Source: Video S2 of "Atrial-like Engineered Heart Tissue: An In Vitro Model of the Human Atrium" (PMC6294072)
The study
The authors differentiate human induced pluripotent stem cells into heart muscle cells with or without retinoic acid (1 µmol/L, days 4 to 7), a treatment meant to steer them towards an atrial type. They cast the cells in fibrin as engineered heart tissues (EHTs) and compare the two kinds of tissue.

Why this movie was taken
It belongs to the contractility measurements, with a companion movie of an untreated control EHT. It shows one EHT, most likely retinoic acid-treated, with no pacing. An EHT is a muscle strip held between two elastic silicone posts, which it bends when it contracts; here it runs vertically, right of centre. The image is greyscale video with no fluorescent marker. The paper does not identify the large bright shape on the left. Contractility was analysed at 14 to 20 days of culture; the cell line (mainly C25 in the paper) and frame interval of this movie are not stated. Scale bar 1 mm.

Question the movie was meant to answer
Does the strip move without pacing, and if so, how often, how fast and how far?

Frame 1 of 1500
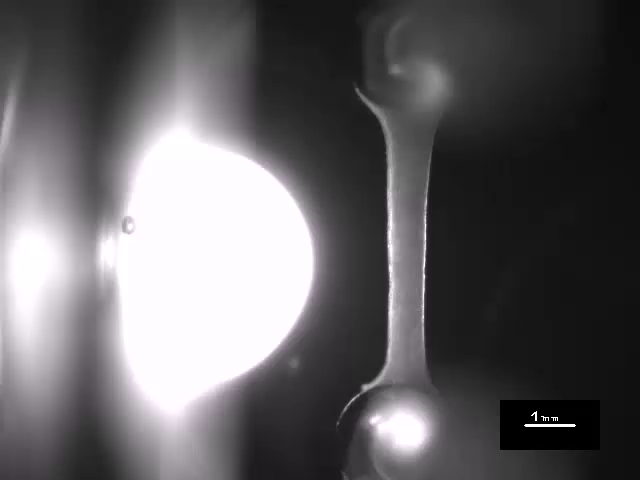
This engineered heart tissue is a small muscle made of human iPSC-derived cardiomyocytes in a fibrin gel. The cells have gathered the gel into a compact, slender strip, about 0.7 mm wide at its waist and about 5 mm long between the posts by the scale bar. It flares at both ends to wrap the silicone posts, as expected of a tissue that has remodelled its matrix and carries tension along its length.

In such tissues, cardiomyocytes that depolarise spontaneously pass action potentials through gap junctions to their neighbours. Calcium enters, triggers further release from the sarcoplasmic reticulum and lets myosin pull on actin; the strip shortens and bends the posts, whose elastic recoil re-stretches it as calcium is cleared. Without pacing, beat rate therefore reports the tissue's own automaticity, while post travel reports force. In other work, atrial-like cells have shorter action potentials and tend to beat faster, with briefer, weaker twitches; whether that holds for this tissue, most likely retinoic acid-treated, is what the movie can test.

At present the strip is intact, continuous and anchored at both ends. One still frame cannot show whether it is resting or mid-twitch, so this length is only a provisional reference.

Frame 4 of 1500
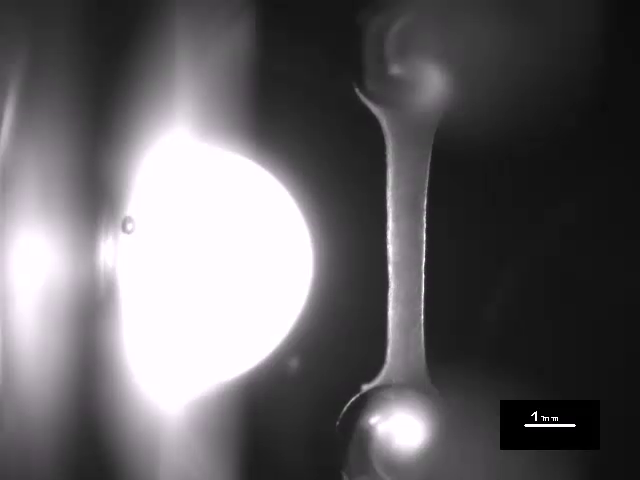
The strip shows no contraction over these three frame steps. Both posts hold their positions, the flared ends grip them in the same way, and the waist keeps its width, with no shortening or sideways bulge beyond the flicker between frames. Any active force from the cardiomyocytes is therefore not changing enough to bend the silicone visibly.

The simplest reading is that the tissue is between beats. In that phase most cells would be repolarised, with cytosolic calcium low and few cross-bridges cycling, while passive tension in the matrix and cells balances the elastic pull of the posts. This is probable rather than shown: with the frame interval unknown, three steps may cover only a small fraction of a beat cycle, and a brief plateau near peak shortening could look equally still. The pause therefore says nothing yet about whether this tissue beats spontaneously, or how fast. The length in the first frame remains a provisional reference.

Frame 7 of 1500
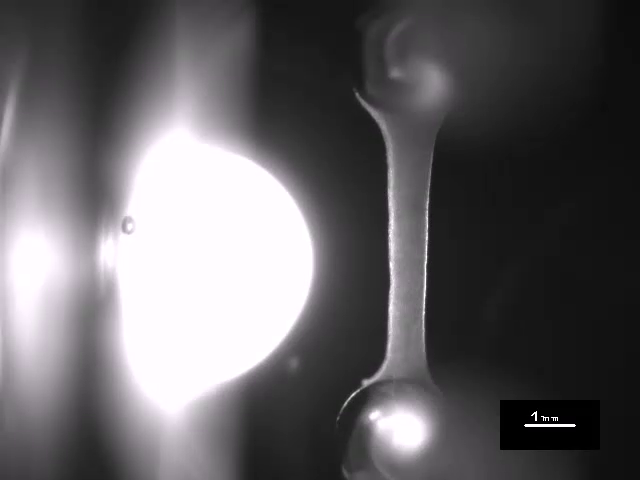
The strip has now contracted: its cardiomyocytes have pulled both ends inward by nearly the same distance, about 0.09 mm each, so the tissue is about 0.18 mm shorter than at frame 4. The flared tissue at the lower post moves with the post's highlight, and the bright neighbouring shape stays put, so this is not camera drift. The waist bows sideways by about 0.03 mm and widens by nearly 2%, as expected of wet tissue that keeps its volume while it shortens.

The whole pull develops within the three frame steps since frame 4. Such a quick, whole-strip pull suggests that an action potential spread through coupled cells and triggered near-synchronous calcium release and cross-bridge cycling. With no pacing, the trigger was probably a spontaneously depolarising group of cells, though its location cannot be seen.

This supports reading frame 4 as rest rather than a plateau, making its length a better reference. One shortening gives neither a beat rate nor peak force, and relaxation has yet to be seen.

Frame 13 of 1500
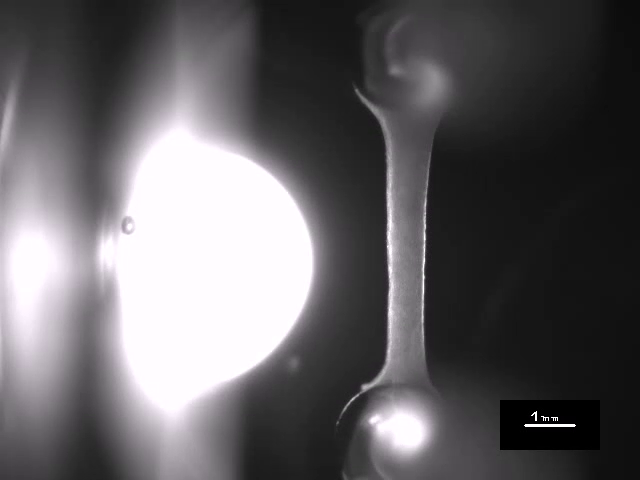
The strip has relaxed, completing a first twitch cycle. At frame 10 both ends are again about 0.08 mm inward, almost exactly where they were at frame 7. The tissue has therefore been caught on the way up and on the way down, and its peak probably lies between these frames and is somewhat higher. By frame 13 both ends have moved back together to within about 0.02 mm of rest.

Most of the relaxation seen here therefore takes about three frame steps. Underneath, cardiomyocytes are probably repolarising and clearing calcium, through SERCA into the sarcoplasmic reticulum and Na⁺/Ca²⁺ exchange out of the cell. Cross-bridges then detach, and the bent posts recoil and re-stretch the tissue. The reversal of both ends confirms that the shortening was an elastic twitch, not slipping or compaction.

From onset after frame 4, the twitch lasts roughly seven to eight frames. Beat rate still needs a second contraction.

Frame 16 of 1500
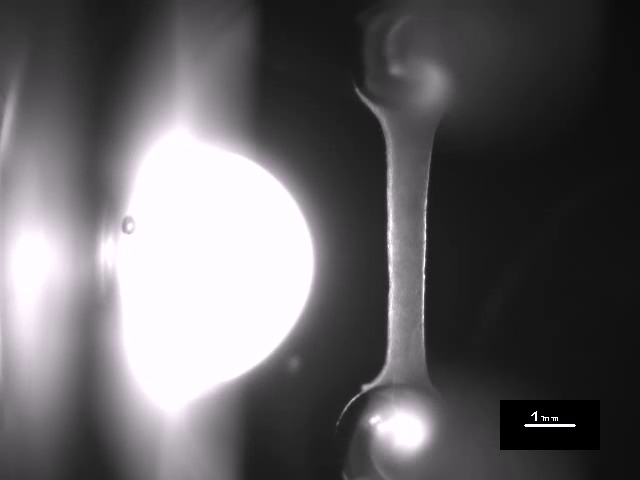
The strip stays relaxed, with no second contraction by frame 16. Both ends hold the positions they had regained after the twitch, and the waist has its resting width. The tissue has therefore rested for about three frame steps since frame 13, so the first beat was not followed immediately by another. As that beat began after frame 4, the interval to the next is longer than about ten frames, which sets only an upper limit on beat rate.

Mechanical rest need not mean electrical silence. Isolated iPSC-derived cardiomyocytes often drift toward threshold between beats because inward-rectifier current is weak. That may not hold here: in other work, untreated EHTs from the C25 line had atrial-like inward-rectifier current, rested near −75 mV and still beat spontaneously (PMC5918194). A weak inward rectifier is therefore not required, and pacemaker current or Na⁺/Ca²⁺ exchange in some cells may supply the drift, while cytosolic calcium stays too low for force that visibly bends the posts. Neither voltage nor calcium is visible in this movie.

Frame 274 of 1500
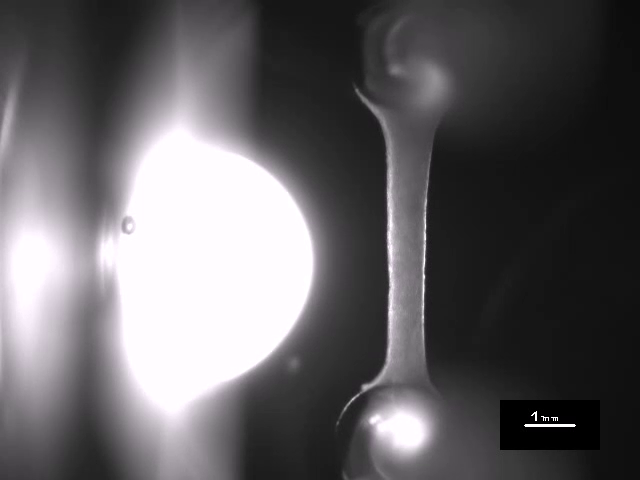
The tissue is still beating without pacing, and its mechanical state has hardly changed since frame 16. It has contracted 17 times since then, once about every 15.3 frames, with no skipped or extra beat. At frames 262 and 265 the strip is at rest. By frame 268 its cardiomyocytes have pulled both ends inward by a little over 0.1 mm. The shortening is still clear at frame 271 and almost gone by frame 274. The steady train fits the earlier limit of more than ten frames per beat.

Caught at their peaks, twitches move the lower end by about 0.13 mm and the upper by about 0.12 mm, more than the first beat showed at frames 7 and 10, which flanked its peak.

Both ends return to their frame 16 positions, so the tissue has neither slipped nor visibly gained resting tension. The similar twitch size suggests that calcium entry and removal, including sarcoplasmic reticulum refilling, balance over each cycle. Without the frame interval, this rhythm cannot yet show whether the beating is atrially fast.

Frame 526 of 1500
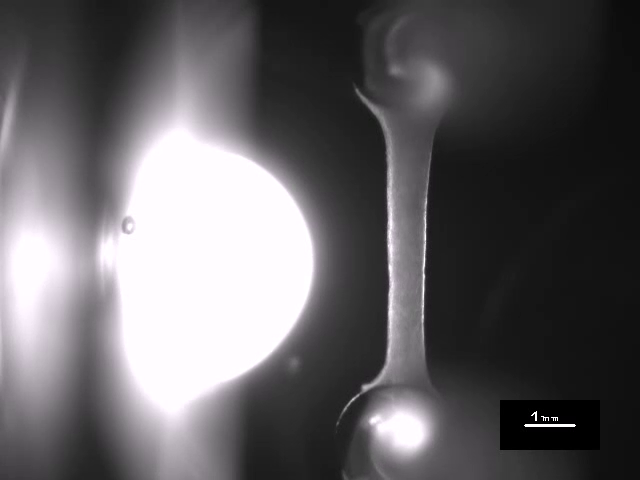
The tissue keeps beating without pacing, and neither its resting tension nor its twitch size has visibly changed since frame 274. Another 16 beats have followed at the same 15.3-frame spacing. The strip is just leaving rest at frame 511. By frame 514 its cardiomyocytes have pulled the lower end about 0.13 mm and the upper end about 0.12 mm inward. Most of this has reversed by frame 517 and nearly all by frame 520, so rise and relaxation again fit within about eight frames. The strip then stays at rest through frame 526, still under passive tension from the posts.

The strip is thus at or near rest for about half of each cycle, probably long enough to clear cytosolic calcium and refill its stores before the pacemaking cells, wherever they sit, reach threshold again. The stable twitch and unbroken rhythm argue against fatigue or loss of coupling so far. Whether the rate is atrially fast remains open without a frame interval.

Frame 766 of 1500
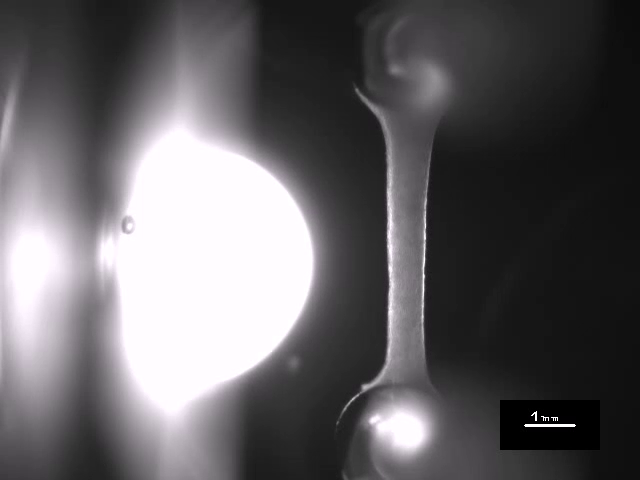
The tissue still contracts without pacing, and its twitch size and resting length show no clear change since frame 526. The strip is at rest at frames 751 and 754. At frame 757 its cardiomyocytes have just begun to shorten it, drawing each end inward by about 0.04 mm, and by frame 760 the pull is near its peak, about 0.13 mm at the lower end and slightly less at the upper. Most of this has reversed by frame 763, and both ends are back at their resting positions by frame 766.

Sixteen more beats have kept the 15.3-frame spacing, each within about half a frame of a perfectly even rhythm. Stable amplitude suggests that calcium release and reuptake remain balanced and that coupling still recruits about the same amount of muscle.

The unchanged resting length argues against diastolic calcium building up enough to raise tone.

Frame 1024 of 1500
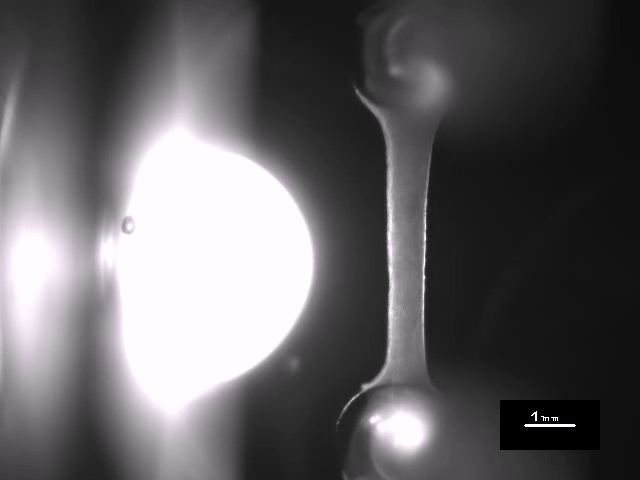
The tissue keeps beating without pacing, and its resting length and twitch size have not visibly changed since frame 766. The strip is at rest at frames 1012 and 1015. By frame 1018 its cardiomyocytes are partway through the pull, with each end about 0.06 to 0.07 mm inward, and at frame 1021 the strip is still shortened by more than 0.1 mm at each end. By frame 1024 the posts have re-stretched it to about its resting length. The two ends again rise and fall together, which suggests that excitation still spreads rapidly through well-coupled muscle.

Seventeen further beats keep the same steady period of 15.3 frames. This favours one dominant, regular pacemaking source. Similar twitches argue against fatigue or progressive calcium loading; whether the rate is atrially fast still depends on the unknown frame interval.

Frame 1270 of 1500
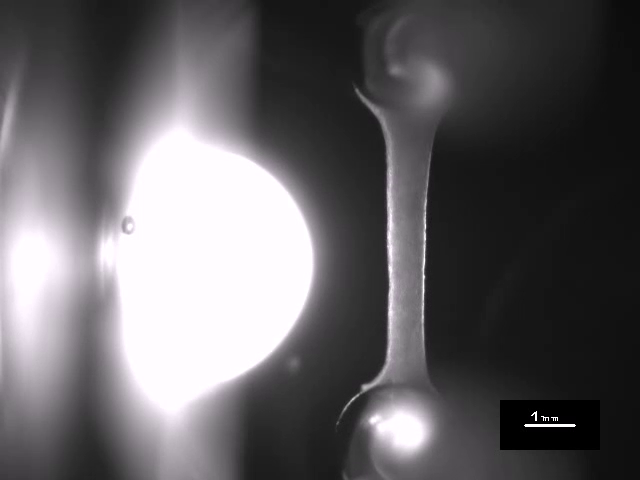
The tissue is still beating on its own, and neither resting length nor twitch size has measurably changed since frame 1024. The strip is at rest from frame 1255 to 1261. By frame 1264 its cardiomyocytes have drawn the lower end inward by about 0.11 mm and the upper end by about 0.10 mm. Much of that shortening remains at frame 1267, and the posts have re-stretched the tissue by frame 1270.

The 16 beats of this stretch keep the steady period of 15.3 frames, which continues to support one dominant pacemaking source. The strip is shortened for roughly half of each cycle, whatever the frame interval.

The strip's repeated return to the same resting length suggests that the cells still clear calcium well enough between beats to avoid lasting tone. Calling the rate fast or the twitch atrially brief still requires real time and the control tissue.

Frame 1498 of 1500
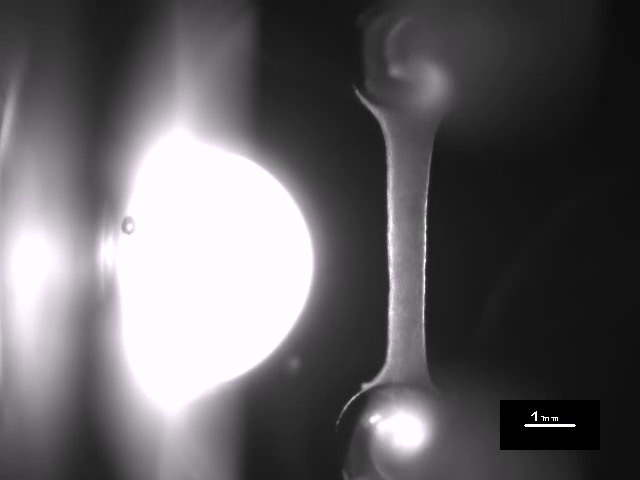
The tissue is still beating without pacing at the end of the recording, and neither its resting length nor its twitch size has measurably changed since frame 1270. The strip is at or near rest from frame 1483 to 1489. By frame 1495 its cardiomyocytes have pulled the lower end inward by about 0.13 mm and the upper by about 0.12 mm, and by frame 1498 the posts have re-stretched it to near its resting length.

This beat ends an unbroken train of 98, one every 15.3 frames. Steady timing suggests a stable dominant pacemaker, but cannot show that the same cells led every beat.

Each twitch shortens the strip by about 0.25 mm, or 4–5% of its length, and widens the waist by about 2.5%, which is what a constant tissue volume predicts. The stable amplitude probably reflects balanced calcium cycling and maintained coupling. Whether this is atrial-like still requires real time and the control tissue.

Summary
This engineered heart tissue is a self-exciting muscle. Some of its human iPSC-derived cardiomyocytes probably depolarise spontaneously and excite their neighbours. Calcium-triggered cross-bridge cycling then shortens the strip, and the bent posts re-stretch it as calcium is cleared; voltage and calcium were not imaged.

The strip rested through frame 4, had pulled both ends about 0.09 mm inward by frame 7, was similarly shortened at frame 10 and had relaxed by frame 13. The same twitch recurred in an unbroken train of 98 beats, one every 15.3 frames, for example at frames 268, 514, 760, 1021, 1264 and 1495. The two ends moved together. The waist widened by about 2.5% at each peak, as constant volume predicts for a strip that shortens by 4–5%.

Resting position and twitch size stayed essentially constant to frame 1498, with no beat-to-beat alternation. This argues against slipping, fatigue or lasting diastolic tone, and suggests that calcium release and removal balanced on each beat.

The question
Largely answered in frames. The strip clearly moves and, given the stated absence of pacing, beats on its own, with every beat within about half a frame of an even 15.3-frame rhythm. At peak the lower end travels about 0.13 mm and the upper about 0.12 mm, so the strip shortens by about 0.25 mm. Most of the rise takes about two and a half frames, with a top speed near 0.05 mm per frame at each end; relaxation takes slightly longer, and the twitch lasts seven to eight frames.

Real rate and velocity remain unknown without the frame interval: beats per minute would be about 3.9 times the frames per second. The companion control, if filmed at the same interval, beat once about every 26.7 frames, shortened by about 0.35 mm and stayed above half its peak for 7.5 frames rather than 4.4. This tissue thus beat about 1.7 times as fast, with smaller, briefer twitches, the direction expected of atrial-like muscle. That is one tissue of each kind, matched only by file order, and force still needs post stiffness.

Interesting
1. The rhythm is very regular, with no skipped or extra beats, whereas the control strip shows one early beat followed by an interval of about its usual length. One dominant pacemaking region probably captures the whole strip. Regularity is well supported, but the single source is inferred. Optical voltage mapping would locate it; ivabradine, or blocking Na⁺/Ca²⁺ exchange, would test what drives it. In other work ivabradine slowed ventricular-type EHTs by only about 17% (PMC13046593), so pacemaker current may be only part of the drive.

2. The two ends move almost equally and with no visible delay, while the waist bows sideways by about 0.03 mm on each beat. Equal travel fits a strip pulling on two similar posts. The bowing may mean that muscle is thicker or differently aligned on one side, although tilted posts or an off-centre attachment could do the same. The bowing is visible; its cause is uncertain. Remounting the strip reversed on the posts, then staining for sarcomeres and fibre direction, would separate these.

3. The strip is shortened for about half of each cycle, and the slower control for only slightly less, about 45%. Twitch duration and beat interval therefore differ between the two tissues by similar factors. Briefer action potentials and faster calcium removal, as reported for other atrial-like cells (PMC7780813), might permit the faster rhythm, or the faster rate might itself shorten the twitch. The proportions are measured, their cause speculative. Pacing both tissues at several shared rates with a calcium reporter, with and without partial SERCA inhibition, would separate these.

